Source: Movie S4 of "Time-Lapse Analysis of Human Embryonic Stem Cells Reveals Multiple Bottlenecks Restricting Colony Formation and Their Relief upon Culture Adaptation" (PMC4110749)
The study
The authors film single human embryonic stem cells after plating and track each cell and its descendants. They compare karyotypically normal sublines with karyotypically abnormal, culture-"adapted" sublines, with or without Y-27632, an inhibitor of the kinase ROCK.

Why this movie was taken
It is the adapted-plus-inhibitor condition. Adapted H7.s6 cells, sorted for SSEA3 (a surface marker of the undifferentiated state), were dissociated to single cells, plated at low density and treated with Y-27632. The images are greyscale transmitted light, with no fluorescent marker. Yellow circles and orange numbers 1–14 mark the initial plated cells. One frame was taken every 10 min over 72 h from plating; the clock is printed in hours. No scale bar is visible in the frames supplied. At the end, the image is shown above reconstructed lineage trees: the vertical axis is plating time, red crosses mark cell death, and labels beginning with C name colonies by their founder cells. "Lost" is not explained, probably cells that could no longer be tracked.

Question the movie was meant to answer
What does each plated cell, and each of its descendants, do over 72 h in the inhibitor?

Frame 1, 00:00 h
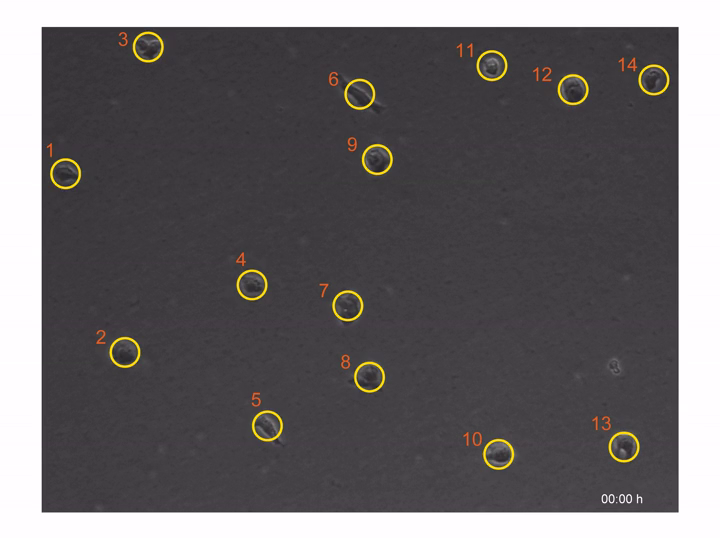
Human embryonic stem cells normally live as epithelial colonies, joined by E-cadherin and anchored to matrix through integrins. In earlier work, breaking them into single cells overactivated ROCK, which drove myosin II contraction, blebbing and often apoptosis. Y-27632 blocks ROCK and relaxes that contraction, so isolated cells can attach, spread and survive better. Adapted sublines carry karyotype changes selected in culture, which often favour survival or growth; the particular change in these cells is not stated. Following each founder separates steps that a final colony count would merge: surviving plating, entering division, keeping both daughters alive, and moving into contact with other cells.

At the start, the fourteen founders are well separated, with no colonies, so each lacks the neighbour contacts that normally support it. Most are still compact, but cell 6 has already stretched into a spindle with processes at both ends, and cell 5 is beginning to elongate. Some founders have therefore gripped the substrate, and clock zero probably falls after some time for attachment. The thin extensions would fit lowered contractility, though one frame without an untreated comparison cannot show the inhibitor's effect. None shows obvious blebbing or fragmentation, but compact cells could still be either settling or failing; the small unnumbered body is probably debris or a dead cell.

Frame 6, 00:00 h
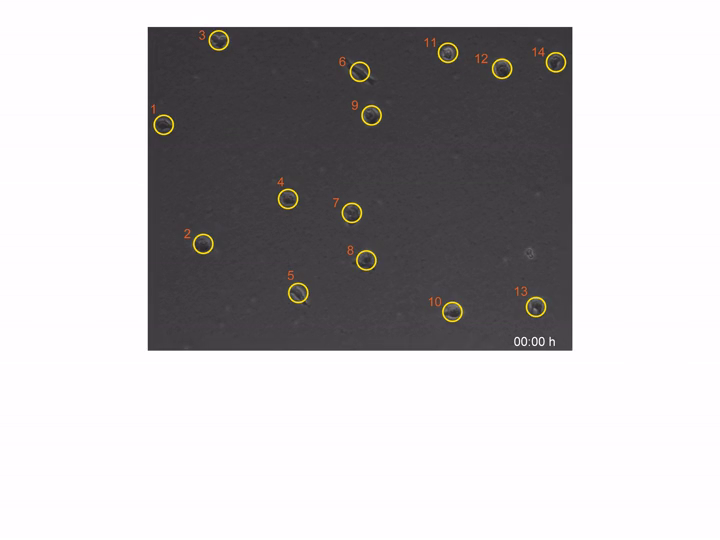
The cells have not moved on in time: the clock still reads 00:00 h, and all fourteen founders keep the same shapes and relative positions. Their smaller appearance comes from the whole picture being scaled down, so it is not evidence of contraction, rounding or loss of adhesion. No founder has divided, died or met a neighbour.

Cell 6 still stretches from both ends and cell 5 mainly from one, so the starting population already varies in how far its cells have spread. That could reflect differences in how soon each cell attached, its cell-cycle stage or how well it recovered from dissociation; one time point cannot separate these. The drawn circles also cover most cell margins, so some founders I called compact may have thin, flat edges that are hidden. How the inhibitor-treated cells behave has yet to be seen.

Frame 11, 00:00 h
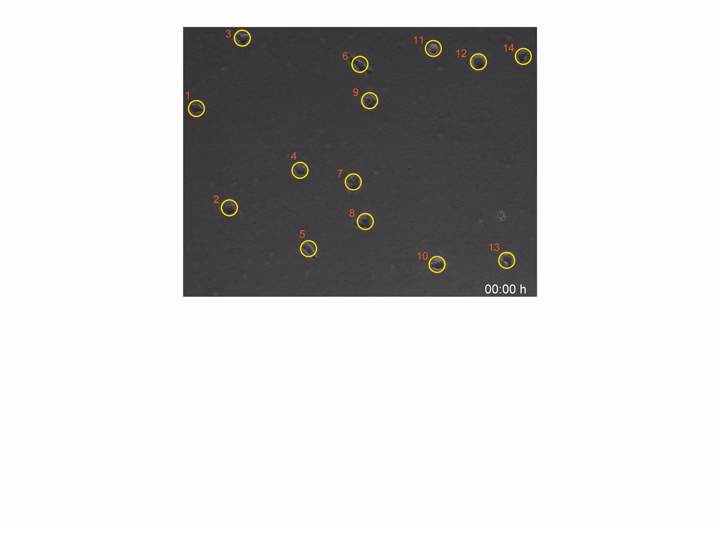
The founders have not changed: the clock still reads 00:00 h, the picture has only been scaled down further, and all fourteen cells keep their shapes and relative spacing. Nothing can yet be said about survival, movement or division in the inhibitor.

The layout does matter for what follows. Every founder is still alone, but cells 6 and 9, and cells 7 and 8, lie only a few cell widths apart, while cells 1, 2 and 3 are much more isolated. If the cells migrate, the close pairs could meet early and form E-cadherin contacts, which in other work support human embryonic stem cell survival. A colony begun that way would come from two founders rather than one, so its size would reflect aggregation as well as division. That is a possibility set by the starting positions, not something seen here.

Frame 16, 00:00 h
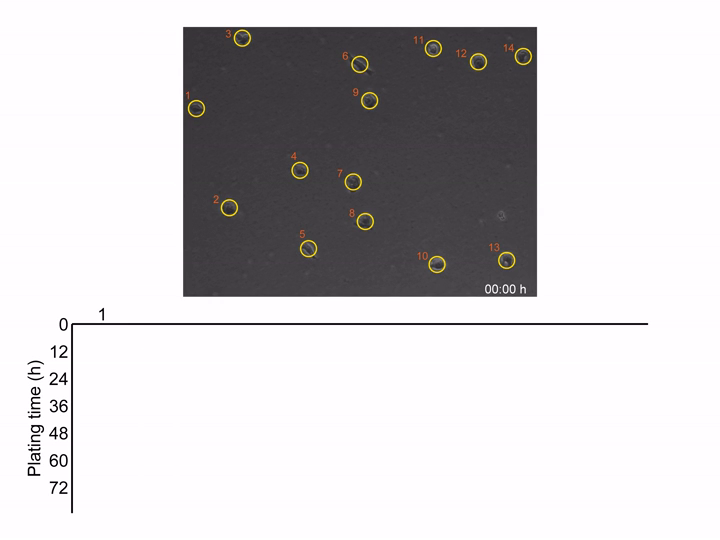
The founders have not changed: the clock still reads 00:00 h, and all fourteen cells keep their shapes and positions, with no division, death or contact. What has been added is an empty lineage chart running past 72 h, with only founder 1 entered at its start. No cell's fate has been recorded yet.

The chart's time axis will separate a founder's delay before its first division from the later cycle times of its descendants. In other work, human embryonic stem cells in established culture usually divide about every 16 to 20 h, so 72 h could hold three or four rounds. A founder that first has to recover from dissociation may manage fewer. Because these cells were probably plated at mixed cell-cycle stages, an early first division could simply mean that the cell was already close to mitosis, not that it recovered faster.

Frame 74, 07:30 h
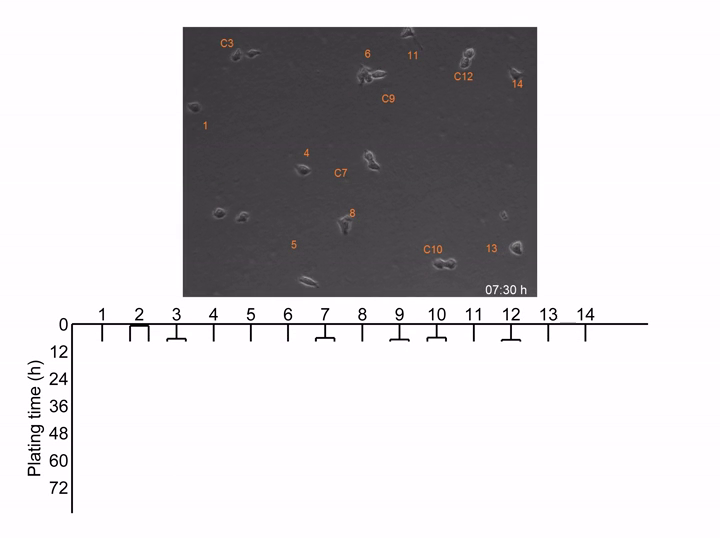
The founders have recovered well enough to spread, migrate and divide. All fourteen lineages continue with no death recorded, so the compact cells are still alive, though that does not yet show they will divide. Founder 2 rounded up by 00:30 h and was a doublet by 01:00 h, so it was probably near mitosis when plated. Founders 7 and 10 followed near 06:10 h, then 3, 9 and 12 by about 07:00 h. That clustering could reflect a shared recovery delay or just mixed cycle stages.

Cells 7 and 10 pulled in their processes and became bright spheres before giving paired daughters, so this was mitotic rounding, not death. Rounding and cytokinesis both use Rho-driven actomyosin, so the contractility left under Y-27632 is enough, perhaps helped by other kinases such as citron kinase.

Cells 5 and 8 change shape and crawl. Cells 6 and 9 met before 9 divided, so that cluster already mixes two founders. The daughters of 7, 10 and 12 stay touching, whereas those of 2 have separated, so division alone does not ensure a cohesive colony.

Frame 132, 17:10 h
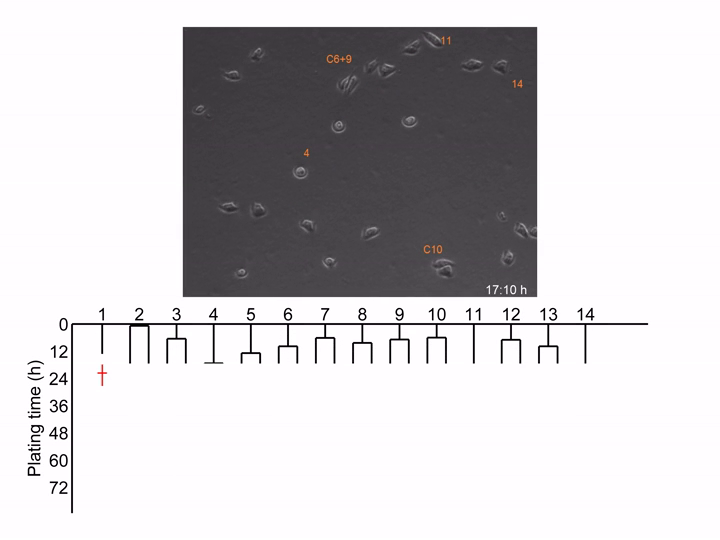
Most founders have now entered the cell cycle, but their daughters are dispersing rather than building colonies. Founder 8 divided near 08:30 h, 6 and 13 near 09:40 h, and 5 near 12:50 h. Founder 4 is now a rounded sphere just as its branch opens, which fits mitosis. Only 11 and 14 have neither divided nor died.

The daughters of 7, paired at 10:40 h, had separated by 12:20 h, and those of 3 and 12 have also parted; pair 10 still holds together. Contacts between lineages 9 and 12, then 5 and 8, were brief, whereas 6+9 persists as a loose group. In other human embryonic stem cell cultures, ROCK inhibition raised motility and so favoured colonies with more than one founder [PMC5428844]. Lower ROCK-driven tension may favour protrusion and weaken junction tightening here too, though these adapted cells may be motile anyway.

Founder 1 dies undivided at about 13 h, the first loss. Its lateness argues against immediate dissociation-induced death, but the cause is unknown.

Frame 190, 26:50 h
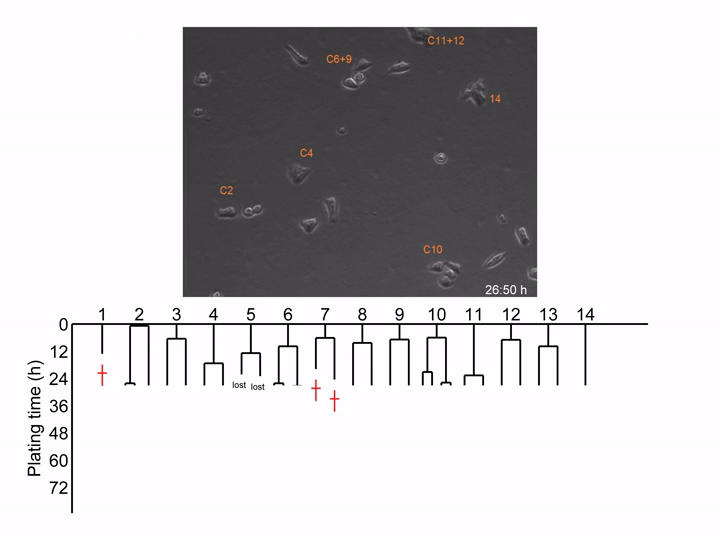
The lineages now diverge: some daughters enter a second division, while both daughters of 7 die. Colony 10, whose sisters stayed in contact, reaches four cells through divisions near 21 and 26 h, giving cycles of about 15 and 20 h. Founder 6's daughters begin to divide 16 to 17 h after birth, inside the mixed 6+9 group. One daughter of 2 rounds at 26:00 h and cleaves by 26:30 h, after roughly 25 h, so cycle length varies widely.

The daughters of 7 probably are the two isolated cells that round up; their branches end near 20 and 24 h. The first has shrunk to a small dark-centred body, while the second is still a larger bright sphere. Sister deaths hours apart fit inherited damage or shared isolation. Contact may help survival, but these few lineages cannot prove it, and founder 14 remains undivided despite touching neighbours.

Founder 4's daughters stay together, founder 11 divides into the 11+12 group, and 2's daughters have come back together. The daughters of 8 touch, then separate. Dispersal is therefore reversible. Both daughters of 5 are "lost" after moving to the field edge, so their fates are unknown, not deaths.

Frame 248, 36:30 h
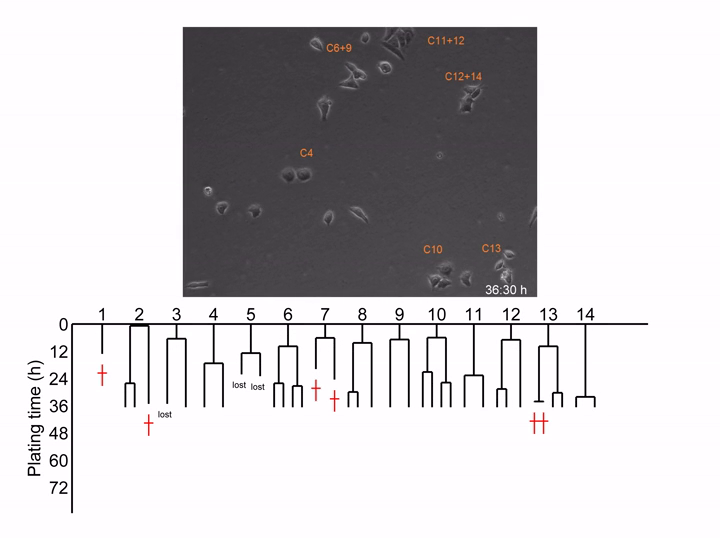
Proliferation and death now occur side by side, sometimes within one lineage. Second divisions begin in 12 (about 28 h), then in 8 and 13 (about 30 h). Founder 14 finally divides near 32 h, so its long delay was not permanent arrest. The daughters of 4, 9 and 11 have not divided again, those of 9 after nearly 30 h.

Founder 13's daughters come back together by 28:30 h, yet when one divides near 34 h, both its progeny are scored dead almost at once, while a bright, granular body appears in the cluster. Such paired death suggests a faulty mitosis or damage inherited from the mother; chromosome missegregation is only a guess. It also weakens my suggestion that contact protects cells. Founder 2's undivided daughter dies near 35 h, probably the small bright body, after its group dispersed.

A loose C12+14 group has formed, whereas one cell of C10 pulls away, so inhibitor-treated groups still exchange neighbours. One daughter of 3 is lost, fate unknown.

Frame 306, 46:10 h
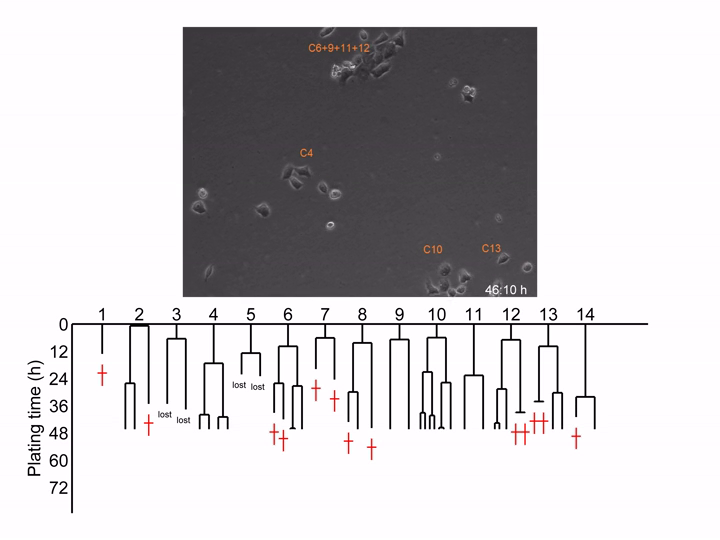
Division and death now almost cancel: eight divisions are scored against seven deaths, so the population barely grows, and survival separates the lineages as much as division does. Colony 10 expands without loss; its cells born near 21 h divide at 39 to 40 h, and one born at 26 h divides near 45:30 h, regular cycles of 18 to 20 h. Founder 4's daughters divide within about an hour of each other, after roughly 23 h; inherited timing or shared surroundings could explain that.

The late-dividing daughter of 12 repeats 13's pattern: it divides near 39 h and both progeny die at once, probably the cell touching 14 that stays round for only about 40 min first. Faulty mitosis or inherited damage would fit. Both daughters in one branch of 6 and one daughter of 14 die without dividing.

Groups 6+9 and 11+12 merge by 43 h, so the largest colony owes much to aggregation. One cell of 8 had joined 6+9 but then collapses into granular fragments at that colony's edge near 46 h, matching the scored death. Another 8 cell, below C4, shrinks into a bright body by 43:30 h. The third rounds near 44:30 h but elongates again and touches a C4 cell, so rounding here is reversible and does not by itself mean death. Founder 3's remaining daughter is lost.

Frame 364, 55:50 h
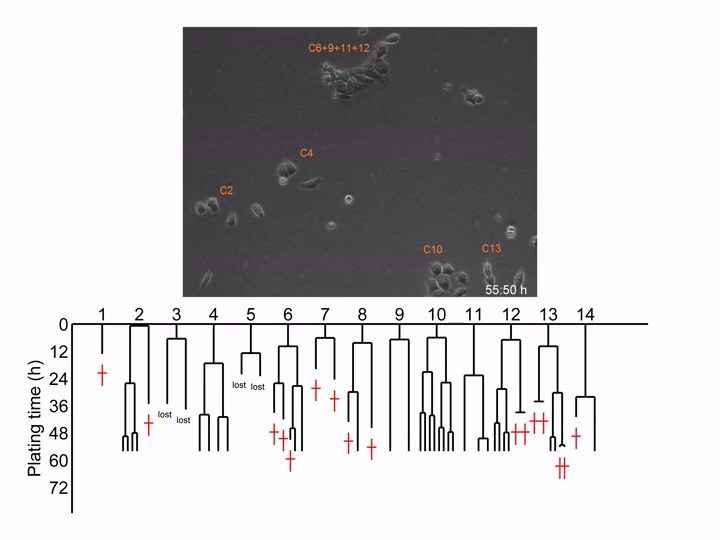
Division now outpaces death, with seven divisions scored against three deaths, but growth is concentrated in a few lineages. C10 reaches eight cells without a loss; one of its cells rounds near 47:50 h and its daughters are spread by 49:20 h. Founder 2's surviving branch divides twice around 48 to 50 h, again with closely matched sister timing. One daughter of 11 divides after about 28 h, so it was slow, not arrested, whereas both daughters of 9 remain undivided after some 49 h inside the largest group. Contact therefore does not guarantee cycling.

In lineage 13 another division ends with both progeny scored dead at once. The mother, above C13, rounds near 53:00 h and cleaves by 53:40 h, a normal-looking pace, but the bright doublet fails to respread as C10's daughters did. Recurrence in both halves of this family favours an inherited lesion or instability over chance, although one branch divides with both progeny alive.

The last cell of 8 rounds again near 49:30 h and stays a sphere without dividing or being scored dead. A cell at C4's edge also rounds near 51 h and shrinks, probably dying although still scored alive.

The merged C6+9+11+12 tightens into a more continuous sheet despite ROCK inhibition, probably through strengthening cell–cell adhesion.

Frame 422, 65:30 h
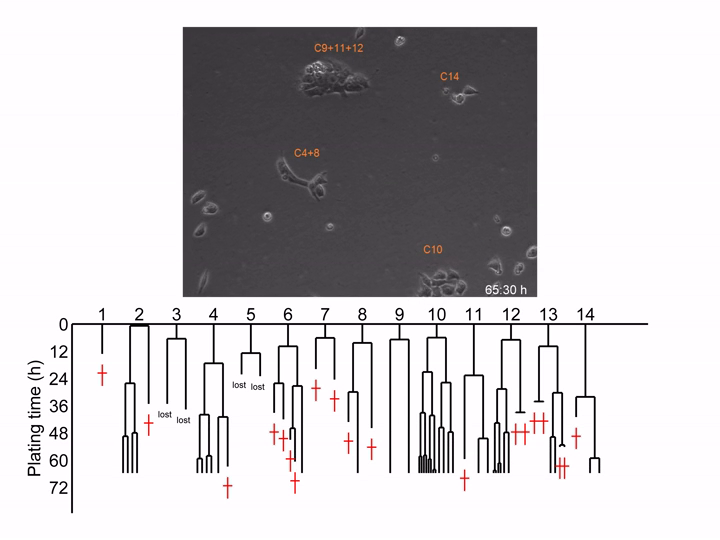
Proliferation speeds up but stays concentrated in a few lineages, with about nine divisions scored against three deaths. In C10, three of the four cells of one half divide around 58 to 60 h, again after about 19 h, while the fourth divides only near 64 h, after about 24 h, so timing within this clone is loosening. Several look bright and rounded at 59:00 h and have respread by 62:20 h, and the clone reaches about twelve cells without loss. One half of lineage 4 also divides in near synchrony at 58 to 59 h, while a cousin is scored dead near 63 h, long after a cell at C4's edge had shrunk. Lineage 12 adds two divisions, and 14's survivor finally divides after about 27 h.

Founder 6 is now down to one living descendant, and its label leaves the large group. One daughter of 11 dies undivided after about 37 h, and 9's daughters still have not cycled. The compacting C9+11+12 therefore probably relies mostly on 12 for growth.

The last cell of 8 respreads near 60 h after about 10 h as a sphere, then meets the stretching C4 by 63:10 h, so even long rounding can be survived. C13's cells regroup, then part; C2 stays dispersed. An isolated cell, probably from 2, has been round since about 64:10 h, either entering mitosis or losing adhesion.

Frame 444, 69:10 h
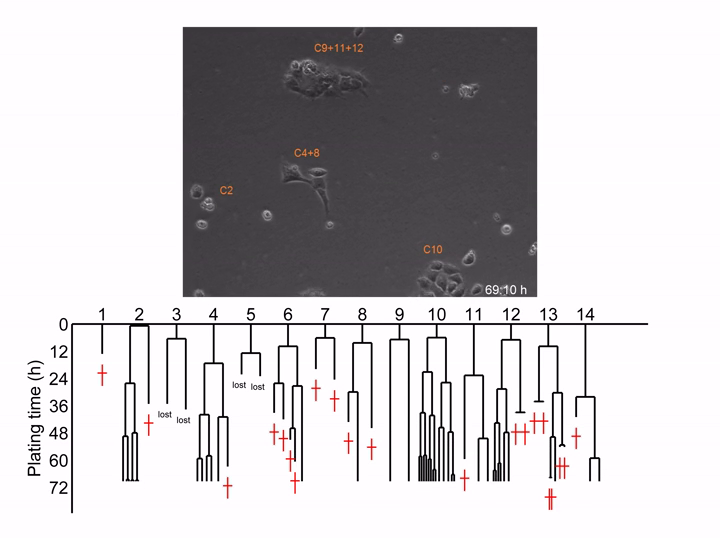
Lineages 2, 10 and 13 now enter mitosis, but with different outcomes. Three of C2's four branches open near 69 h, about 20 h after birth; by 69:10 h one rounded cell has become a tight cluster while two spheres have not yet cleaved. The sphere just below the label has been round for under an hour, but the distant one has stayed round for about 5 h. In another human pluripotent line, mitosis from chromosome condensation to cytokinesis took about 29 min [PMC6411485], so this cell is either held up in mitosis or rounded through poor attachment beforehand. The near-synchrony between cousins suggests inherited cycle timing, but whether the newborn cells survive is not yet visible.

In C10, an edge cell becomes a bright sphere at 66:30 h, cleaves by 66:50 h, and the colony margin is spread again by 68:00 h. Its branch divides after about 19 h, again without loss.

Lineage 13 instead divides near 67:30 h with both progeny scored dead by 67:50 h, the third such event in this family; a bright sphere at the field edge that breaks into a granular cluster is probably this pair. Repeated failure across generations further favours heritable instability, though the underlying defect is unknown. One descendant survives.

C9+11+12 spreads at one end, yet 9's daughters remain undivided. C14 contracts into a compact, irregular cluster without a scored death. C4+8 keeps extending long processes, so its cells remain motile while in contact.

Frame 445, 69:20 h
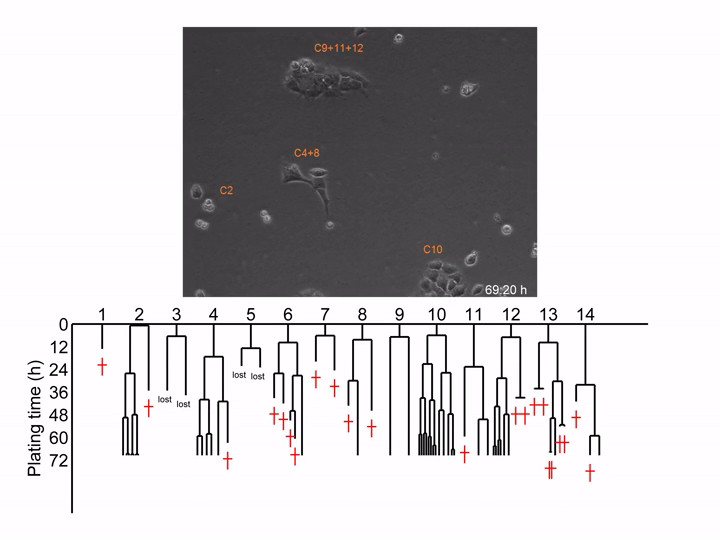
Two rounded cells complete cleavage within this 10-minute interval, so the synchronous mitosis in lineage 2 now has direct support. The single sphere below the C2 label and another a short distance away each become a touching doublet, alongside the cluster already divided at 69:10 h. All three probably belong to lineage 2, and their timing fits closely inherited cycle length, although the distant cell had been round for about 5 h before cleaving and its neighbour for less than one. So fast furrowing in Y-27632 again shows that enough actomyosin contractility remains for cytokinesis, and any delay in the distant cell came before furrowing. The fourth cell there is still single. Whether these daughters respread will decide their fate.

Lineage 14 meanwhile loses one of its two remaining cells, scored dead about 10 h after birth. The compact, irregular cluster, probably C14, draws in further, consistent with detachment and dying, though its sister is still scored alive. The larger colonies barely change.

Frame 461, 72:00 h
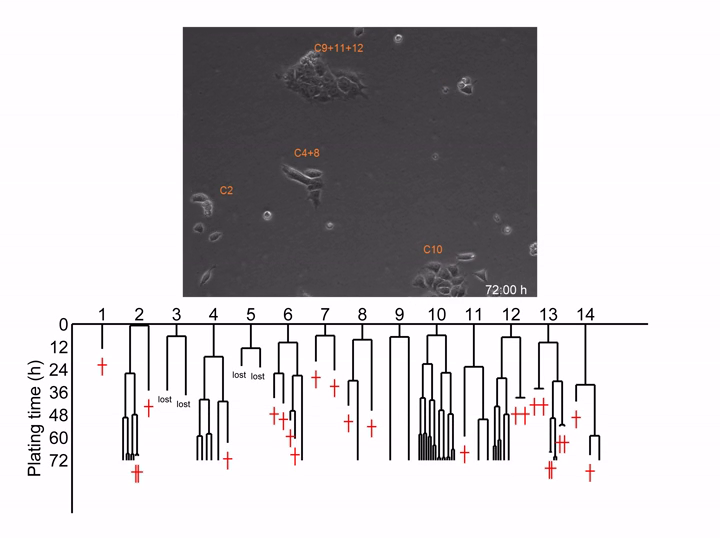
Final divisions add cells, but newborn survival still differs between lineages. C10's remaining three cells divide between about 70:30 and 71:10 h, 23 to 25 h after birth, slower than the 19 h of the sister that divided at 66:30 h: cells round, form doublets and flatten again, without a loss. Lineage 13's survivor also rounds, cleaves by 70:20 h, and gives daughters that spread and separate by 71:30 h. Both remain alive at the end, so any inherited defect in this family is not lethal at every division.

In lineage 2, one division leaves both progeny scored dead by 69:50 h. This is probably the distant doublet, born after about 5 h of rounding, which closes back within half an hour into a single bright body about as large as the mother sphere. The daughters may have died pressed together, or cleavage may have regressed. Rapid death after a stressed mitosis would fit other human pluripotent cells [PMC6411485]. The pair below C2 instead respreads.

C4+8 retracts its long process but stays connected, while C9+11+12 broadens. Ten founders end with 41 living tracked descendants, 16 of them from founder 10, although 9's daughters never divide again. Clonal growth therefore depends on repeated successful cycles, while aggregation enlarges some colonies; attributing either to Y-27632 or adaptation needs the comparison movies.

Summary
Dissociated human embryonic stem cells must attach, re-enter the cycle and keep their daughters alive; migration and adhesion then decide which cells share a colony. Thirteen of fourteen founders divided: 2 within about an hour, eleven by 17 h, 14 only near 32 h. Founder 1 died undivided near 13 h. Rounding and rapid cleavage show that enough contractility for cytokinesis remained in Y-27632. Many daughters dispersed and regrouped, and by 43 h groups 6+9 and 11+12 had merged into a mixed colony that later tightened.

From about 20 h the lineages diverged. C10 divided every 15–25 h without a death, reaching sixteen cells, while both daughters of 7 died by 24 h and lineages 6, 8 and 13 lost many cells. Divisions and deaths nearly balanced between 36 and 46 h; divisions then led. Of 41 tracked cells alive at 72 h, 16 came from C10.

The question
The movie answers most of the question for fates. Ten founders had living tracked descendants at 72 h. Founder 1 died, both daughters of 7 died, and the daughters of 3 and 5 were lost, so their fates are unknown. The chart records 24 deaths, spread across the movie rather than confined to plating. Images support several divisions and deaths directly. Shape alone misleads: the last cell of 8 stayed round for about 10 h, then respread and joined C4.

Movement and contact are answered only partly: paths are not drawn, and individuals are hard to follow in C9+11+12. In the study's movie of what is probably the same adapted subline without inhibitor, ten of twelve founders divided and seven had survivors at 72 h, but first divisions came later (median about 15 h, against 8.5 h here) and colonies were tighter and mostly from one founder. This suggests that Y-27632 mainly speeds the first division and promotes dispersal and mixing, in line with raised motility elsewhere [PMC5428844]. Single fields with uncertain start times cannot prove it.

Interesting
First, five divisions, three in lineage 13 and one each in 2 and 12, left both progeny scored dead almost at once. The mother in 2 had been round for about 5 h, suggesting a mitotic delay or poor attachment, whereas at least two others cleaved after about 40 min, so one cause may not fit all. In other human pluripotent cells mitotic errors are common and mitotic arrest kills quickly [PMC6411485]. Live chromosome and caspase reporters would test this.

Second, 9's daughters stayed undivided for about 65 h inside a colony where 12's cells divided. They may be quiescent, senescent or differentiating, or tracking may have failed in the crowd. I am moderately confident they did not divide. A FUCCI cell-cycle reporter plus clone-specific labels, then staining for OCT4 and p21, would help.

Third, related cells often divided nearly together, as in C2 near 69 h and three C10 cells at 58–60 h, though other C10 sisters were 4 to 5 h apart. Cycle length may be inherited, though shared surroundings could also synchronise them. I am fairly confident of the partial synchrony but not its cause. Comparing separated sisters with unrelated neighbours would distinguish these.

